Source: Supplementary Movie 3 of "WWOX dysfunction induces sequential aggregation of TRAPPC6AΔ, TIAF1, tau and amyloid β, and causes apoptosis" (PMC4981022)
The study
The authors express fluorescently tagged WWOX and TPC6AΔ (a shortened isoform of the vesicle-trafficking protein TRAPPC6A) in cultured mammalian cells. They test where the proteins are, whether they bind each other, and what the growth factor TGF-β1 does to them.

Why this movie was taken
The text cites Movies 1, 2 and 3 together for one time-lapse FRET experiment. COS7 cells (monkey kidney fibroblasts) transiently express ECFP-TPC6AΔ and EYFP-WWOX, and are treated with TGF-β1 (5 ng/ml) after about 24 h in culture. FRET was excited at 440 nm and detected at 535 nm. This file is a single panel, in yellow-green on a dark background. The three movies are probably separate channels of the experiment; the colour suggests the EYFP (WWOX) channel, but the caption does not say, and it could be another signal. 61 frames; no clock or scale bar is visible in the frames supplied, and the frame interval is not stated.

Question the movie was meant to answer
Does the location, intensity or pattern of the fluorescent signal in the cell change over time under TGF-β1, and if so how?

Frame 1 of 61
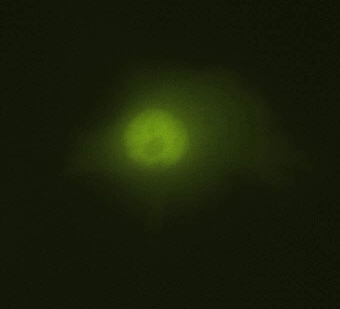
The cell is a single transfected COS7 fibroblast, spread flat on the substrate, with its labelled protein mostly in the nucleus. The nucleus is a bright rounded body, about twice as bright as the cytoplasm just beside it, and the cytoplasm fades out to thin, tapering edges. One darker patch inside the nucleus is probably a nucleolus, whose dense interior the protein largely fails to enter; the rest of the nucleoplasm is filled fairly evenly, with no distinct puncta.

Two companion movies show the same cell, one of them in cyan and so probably the ECFP-TPC6AΔ donor. This signal looks like a blend of the two, so it is more likely the raw FRET image, carrying donor bleed-through as well as energy transfer, than EYFP-WWOX alone; this remains unconfirmed. All three put the signal in the nucleus. EYFP-WWOX, at roughly 70 kDa, should be too large to diffuse freely through nuclear pores, and WWOX has a nuclear localization signal between its WW domains (PMC4414138), so import is plausible. Greater thickness at the nucleus and out-of-focus light may exaggerate the contrast.

TGF-β1 acts through surface receptors and is known to send Smad proteins into the nucleus. The experiment asks whether it also relocates this pair or changes their binding. Raw signal alone cannot show binding. The companion movies begin with a slightly more spread cell, so this is an early state but not the start of recording, and whether TGF-β1 has already acted is unknown.

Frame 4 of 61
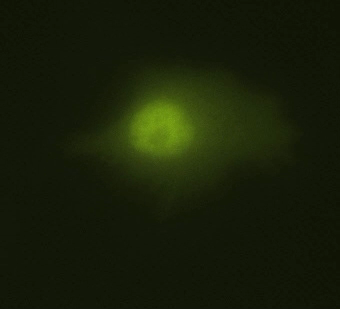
The cell is reshaping its edges while the labelled protein stays in the nucleus. On the side with the broader cytoplasm, the low, tapering extension draws in and a blunter, ragged margin replaces it, most clearly between frames 2 and 3. On the opposite side the cytoplasm narrows into a slender process without yet reaching farther out, so this is a retained corner being thinned, not an advance. This is probably ordinary fibroblast motility, with actin polymerisation pushing one margin outward while myosin contraction and loss of adhesions pull in others. The nucleus moves by nearly a fifth of its diameter, upward with the cell body and toward the blunt margin. Cytoskeletal pulling could carry it, although stage drift may contribute because the lower spike shifts similarly.

The nucleoplasm keeps nearly the same brightness and the probable nucleolus stays dark, so there is no sign of net export or of clustering. The cytoplasm toward the blunt margin looks slightly brighter, but a thicker, gathered cell edge would explain that without new protein arriving. Without an untreated cell, the movement cannot be credited to TGF-β1.

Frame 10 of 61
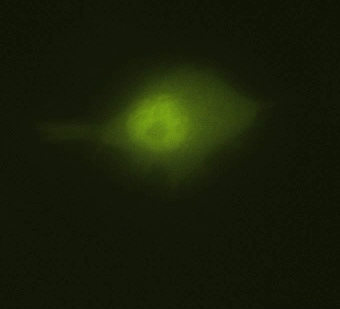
The cell is pulling in its broad side while pushing out a process on the opposite side, so it goes from flat and spread to compact and spindle-like. The ragged margin loses its lower corner around frames 6 to 8 and tapers to a point with a faint thread beyond it, probably a retraction fibre still held by an adhesion. The lower spike shortens too, while the opposite process lengthens by nearly half a nuclear diameter, mostly from frame 6 to 9. Myosin contraction with adhesion release, and actin- or microtubule-driven extension, would explain this. The blunt margin that I had suggested might be advancing now looks like a retracting edge.

The cytoplasm beside the nucleus brightens and blurs the nuclear border, but the nucleoplasm does not dim. Thickening of the contracting cell body is therefore a simpler explanation than export, though a small redistribution cannot be excluded. The probable nucleolus stands out more sharply, perhaps through a focus change; there are still no puncta.

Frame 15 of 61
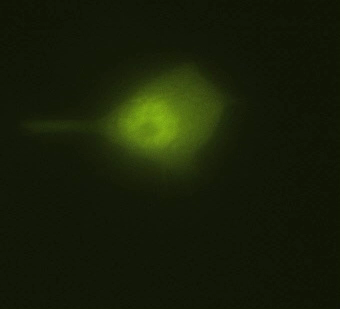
The cell is now shifting its whole body toward the slender process, with the broad side acting as a retracting rear. That rear margin draws in steadily by about half a nuclear diameter, and a faint thread persists at its tip, consistent with a retraction fibre. The process tip advances by nearly a third of a nuclear diameter, and the nucleus follows by only about a sixth, reversing its earlier movement. These unequal displacements argue against stage drift alone. Myosin contraction and adhesion release at the rear, with cytoskeletal pulling on the nucleus, would probably account for them. The lower spike is largely absorbed, while an upper corner sharpens, perhaps where an adhesion still resists the contraction.

The nucleus starts to narrow, losing about a fifth of its width across the cell's long axis, as expected if it becomes less flattened when the cell stops being so spread. The cytoplasm behind it brightens as its area shrinks, which packing the same protein into a thicker layer would explain. The nucleoplasm gains only slightly and the probable nucleolus stays dark, so nothing yet requires export or clustering, or ties the motility to TGF-β1.

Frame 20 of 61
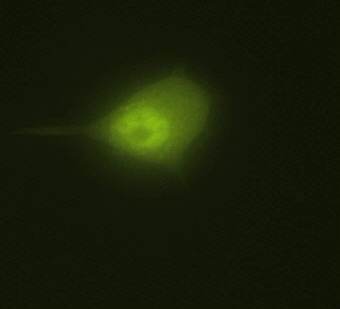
The cell goes on rounding up. Its angular rear becomes a smooth, convex margin and draws in by about a quarter of a nuclear diameter, while both side corners shrink to faint threads, probably retraction fibres left where adhesions still hold. Cortical actomyosin tension winning over weakening adhesion would explain this. The slender process thins but lengthens little: its base and the nucleus move steadily the same way until about frame 19. Some of that shared movement could be stage drift, so continued protrusion is less certain than rear retraction.

The labelled protein remains concentrated in the nucleus, slightly brighter and more mottled around a sharper dark nucleolus. Smaller dim areas may be other nucleoli or dense chromatin, though better focus or a thicker nucleus could produce the same change. The cytoplasm beside it brightens more than the nucleus does, so their ratio falls from about 1.9 to 1.8. Thickening would explain this, while a small movement of protein into the cytoplasm cannot be excluded. A faint speck persists beside the nucleus from about frame 17, too weak to call an aggregate or vesicle. Because the nuclear signal itself rises, no net export is required.

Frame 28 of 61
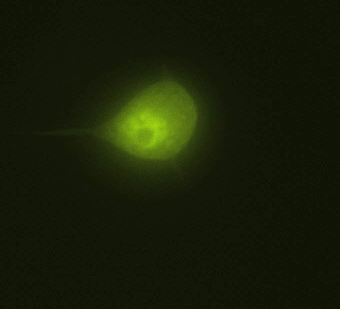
The cell is now contracting from both ends into a compact egg shape, so the earlier picture of a body migrating toward its slender process looks less likely than general rounding. The rear draws in by about a quarter of a nuclear diameter and the side threads fade. The process thins and dims, its visible tip recedes and its base moves slightly back toward the nucleus. Continued actomyosin contraction with failing adhesion would explain this.

The nucleus narrows and brightens around a smaller, rounder nucleolus, probably because it loses the flattening imposed by spreading, which stacks the same protein in a taller column; in other work, nuclei are rounded in round cells and flatten with spreading at constant volume (PMC8730821). The cytoplasm brightens as it thickens, by the same roughly one-eighth as the nucleus, so their ratio hardly changes and the blurred nuclear border gives no evidence of export.

TGF-β1, WWOX-linked stress (WWOX is pro-apoptotic in other work), early mitotic rounding or light damage could each drive the contraction. The persistent nucleolus and absence of blebs or nuclear fragments show no overt mitosis or apoptosis yet.

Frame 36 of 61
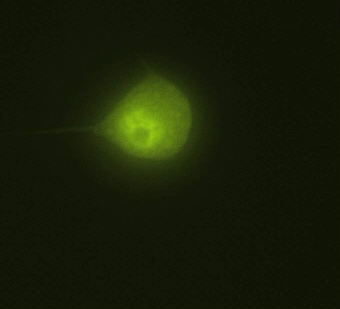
The cell's contraction has slowed, and its remaining attachments now set its shape. The rear draws in by only about a tenth of a nuclear diameter, and the nucleus shifts a similar distance toward the slender process, so part of this could be stage drift. The upper corner, however, rises and sharpens, and its thread swings toward the process side, while the lower side thread fades. Cortical tension pulling against one surviving adhesion, with release at another, would explain this unequal change; a small new protrusion is also possible.

The process, thin and nearly straight, is faintly traceable to the field edge again, so the earlier receding tip was probably a loss of visible signal rather than true retraction.

The labelled protein stays nuclear, at nearly unchanged brightness and without distinct puncta, around a persistent nucleolus. The blurred nuclear border gives no clear evidence of export. With no blebbing or nuclear fragmentation, overt apoptosis remains unsupported, and the persisting nucleolus and anchored process argue against mitotic rounding.

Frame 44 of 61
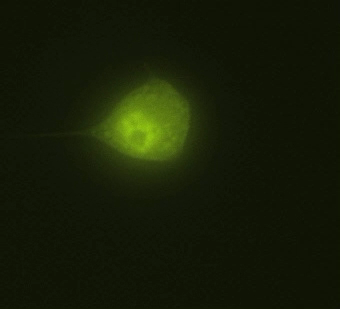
The cell gives up more of its upper attachment while the slender process still holds, so it contracts slowly without becoming a sphere. The upper corner blunts and draws down by roughly a tenth of a nuclear diameter, leaving a faint thread behind, which makes the small new protrusion I suggested earlier unlikely. The rear margin flattens into a straighter edge between two soft corners. Free rounding would make it more convex, so residual adhesions or uneven cortical tension probably shape it. Nucleus and process base shift slightly the same way, which could include stage drift.

The labelled protein keeps its nuclear enrichment at almost constant brightness around the same nucleolus. A second dim nuclear area shows more clearly, probably another nucleolus or dense chromatin coming into focus. The cytoplasm becomes grainier, with small spots near the process base and in the lower rear cytoplasm. The same grains appear in both companion channels, so they are real structure and not noise, although a focus change may reveal them. Vesicles or mitochondria that exclude or carry the protein could explain them. Structure shared by every channel could also be local cell thickness, so it is not by itself evidence of clustering.

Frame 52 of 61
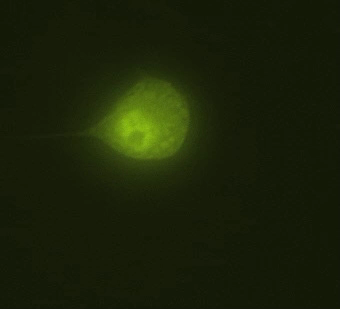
The cell's rear finishes rounding while its slender process stays attached. The straight rear edge bows into a smooth convex curve as its two corners soften, mostly by frame 49, and the upper thread fades to a trace. This supports my earlier guess that residual adhesions held that edge flat: once they weaken, cortical tension can round it. The cell's overall size and the nucleus's position barely change, so contraction is nearly complete.

The cytoplasm becomes more mottled, with brighter granules behind the nucleus and small dim spots along the upper and rear margins. The companion channels show the same granules, so noise does not explain them. Organelles or vacuoles that exclude the protein, surface folds from excess membrane, or protein gathering on vesicles could each produce the pattern, and a focus change could reveal it.

The labelled protein remains enriched in the nucleus around the same nucleolus, but nucleus and cytoplasm both dim by about 7%, extending a slow decline since about frame 28. Both companion channels dim too, so bleaching or a small loss of focus is likelier than export: the nuclear to cytoplasmic ratio stays near 1.7. There is still no blebbing or nuclear fragmentation.

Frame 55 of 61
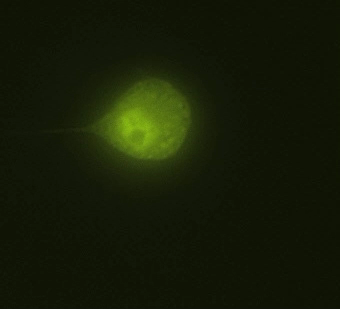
The cell has almost stopped contracting and now holds its teardrop shape, probably because cortical tension is balanced by the anchored process. The rear margin and nucleus barely move. The upper edge is smooth, but a trace of the upper thread persists here and stays clear in the companion ECFP movie, so a retraction fibre still marks that former corner without shaping the outline. The process stays connected but swings slightly upward at its base, more than the nucleus moves, and bends a little beside the cell body. A slackening or shifting pull along it could explain this.

The cytoplasm near the rear margin now shows a few small, roundish dim spots, one beside a brighter speck, and brighter granules lie in the lower rear cytoplasm. The dim spots favour vacuoles or endocytic vesicles that exclude the protein, since contraction leaves surplus membrane to internalise; surface folds or a focus change remain possible. The granules recur in all the channels, so they could be protein-bearing vesicles, local thickness or cytoplasm between vacuoles. They are not clear evidence of protein clustering.

The labelled protein keeps its nuclear enrichment around the same nucleolus, with no clear export, blebbing or nuclear fragmentation.

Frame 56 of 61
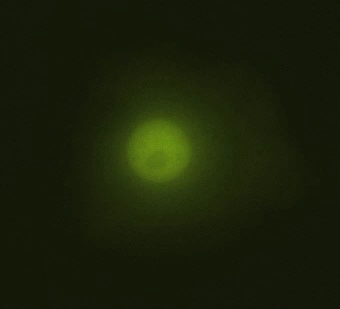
The cell is again the flat, well-spread fibroblast, and the change from the teardrop at frame 55 is a break in the recording, not something the cell did. Both companion movies show the same cell in continuous order: they open with this spread state and end with the teardrop, without the break. This frame is therefore the earliest moment of the experiment, placed late in this file, and there was no collapse, rupture or respreading.

The bright disc is the intact nucleus, nearly circular and holding the labelled protein evenly around an off-centre dim nucleolus. The broad, faint surround is thin cytoplasm reaching several angular corners, as expected when adhesions hold the edges of a flat cell. The nucleus is about half as wide again as in the teardrop and roughly a quarter dimmer. Flattening by cell spreading would shorten the column of protein viewed from above and so explain both differences.

The cytoplasm beside the nucleus is fainter than in the teardrop and the nuclear to cytoplasmic ratio is higher, about 2.1 compared with 1.7. Because the thin cytoplasm contributes little light, this alone does not show import or export. Whether TGF-β1 had been added by this moment is not marked.

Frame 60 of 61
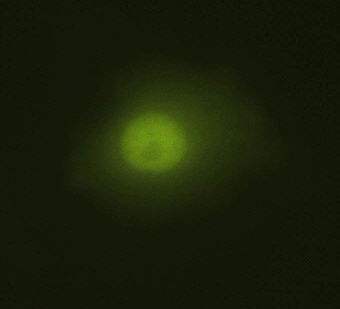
The cell is drawing in its broad, thin cytoplasm, at the beginning of the contraction already seen in frames 1–55. The lower margin retracts unevenly, by about a quarter to two-fifths of a nuclear diameter, and most at the sides. The lower corner on the side that bears the slender process in the teardrop narrows into a point, probably where an adhesion resists actomyosin contraction. The slender process seen earlier in the file probably grows from this anchored corner, so it would begin as retained cytoplasm.

The nucleus flattens slightly along one axis and shifts upward by about a sixth of its diameter. Because the lower margin moves the same way, stage drift may account for part of both, but the uneven retraction and the narrowing corner show real shape change. Both nucleus and nearby cytoplasm brighten by only about a twentieth, consistent with slight thickening. The protein stays nuclear around a dark nucleolus, without evident export or puncta, and TGF-β1's role remains unresolved.

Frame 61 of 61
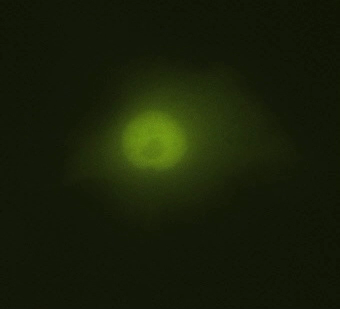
The cell stays spread and keeps tensing between its attachments. The lower margins on both sides of the nucleus draw inward between persisting corners, so the outline becomes more angular, as expected when actomyosin tension pulls in cell edges between anchored points. One side corner reaches outward by about a sixth of a nuclear diameter, which could be a small protrusion or merely a dim edge becoming visible. The nucleus shifts slightly away from the lower margin and gains a shallow notch beneath the nucleolus, perhaps a fold from uneven cytoskeletal pressure. The nucleolus looks sharper, possibly through focus.

The labelled protein remains nuclear at similar brightness, without puncta or evident export. This frame leads directly into frame 1, so the movie's true course runs from frame 56 through here and on to the teardrop of frame 55. Along that course the nucleus brightens by about half and then fades slightly. Apart from a dim start in the yellow companion, that channel and the probable ECFP donor brighten and fade nearly in parallel, as a thickening cell would. Without an untreated cell, the movie cannot show that TGF-β1 caused these changes, and uncorrected signal cannot show altered WWOX–TPC6AΔ binding.

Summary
The labelled signal, most likely the raw FRET image but possibly EYFP-WWOX, is concentrated in the nucleus of a COS7 fibroblast and largely excluded from its probable nucleolus. The true order is frames 56–61, then 1–55: two companion movies show the same cell running continuously from the spread state to the teardrop, so the jump at frame 56 is a break in the file, with no death or recovery.

The cell begins spread thin (frames 56–61 and 1–4). One anchored corner narrows into a slender process, which extends from about frame 6 to 15 as the broad opposite side draws in. By frame 28 the cell is compact, and by frame 55 a teardrop still tethered by that process. Actomyosin tension winning over weakening adhesions probably drives this. As the body gathers, the nucleus narrows and both nucleus and cytoplasm brighten to about frame 28; both then dim slowly by about a tenth. Cytoplasmic granules and small dim spots become clearer from about frame 44.

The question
Partly. The signal's pattern and intensity change. From frame 56 to frame 28 the nucleus brightens by about half. Cytoplasm near it brightens more, so the nuclear to cytoplasmic ratio falls from about 2.1–2.2 to 1.7, mostly by frame 20, and then holds. The nucleus remains the brightest compartment; granules become clearer late, but without clear evidence of clustering. The probable ECFP-TPC6AΔ donor and the other yellow channel brighten and then dim nearly in parallel, and after the first few frames the ratios between channels stay within a few percent. Cell thickening, focus and late bleaching could therefore explain most of this, with no selective rise in the nuclear FRET signal. Some movement of protein into the cytoplasm cannot be excluded.

The movie does not show that TGF-β1 is responsible, because the time of addition is unmarked and no untreated cell is shown. Nor can it show whether WWOX–TPC6AΔ binding changed: the channel identities and display scaling are unstated, and CFP bleeds substantially into a CFP–YFP FRET channel (PMC6468510), so corrected FRET is needed.

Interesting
First, the cell contracts almost completely while one slender process stays attached (frames 15–55). It begins as a stationary corner and later extends. Local adhesions or microtubules may resist the tension. The contraction is clear, its cause unknown. Imaging paxillin and tubulin with and without TGF-β1, a ROCK inhibitor or lower light would separate these causes.

Second, the nucleus narrows by roughly a third, almost all of it by frame 28, while its nucleolus persists. In other work nuclei flatten at constant volume as cells spread (PMC8730821), so the reverse, a taller nucleus in a rounder cell, is the simplest reading; loss of volume, as in early stress, remains possible. I am fairly confident of the narrowing, less of its size given the blurred border. Confocal stacks with a DNA dye and a caspase reporter would distinguish these.

Third, the late cytoplasm becomes mottled, with brighter granules and small dim spots near the rear margin (frames 44–55). The pattern recurs in all three channels, so it is real structure. Surplus membrane may be internalised as vacuoles, or trafficking may be disturbed by TPC6AΔ overexpression. Confidence in the cause is low, since focus could contribute. Dextran uptake and endosome markers, compared with cells expressing WWOX alone, would test this.

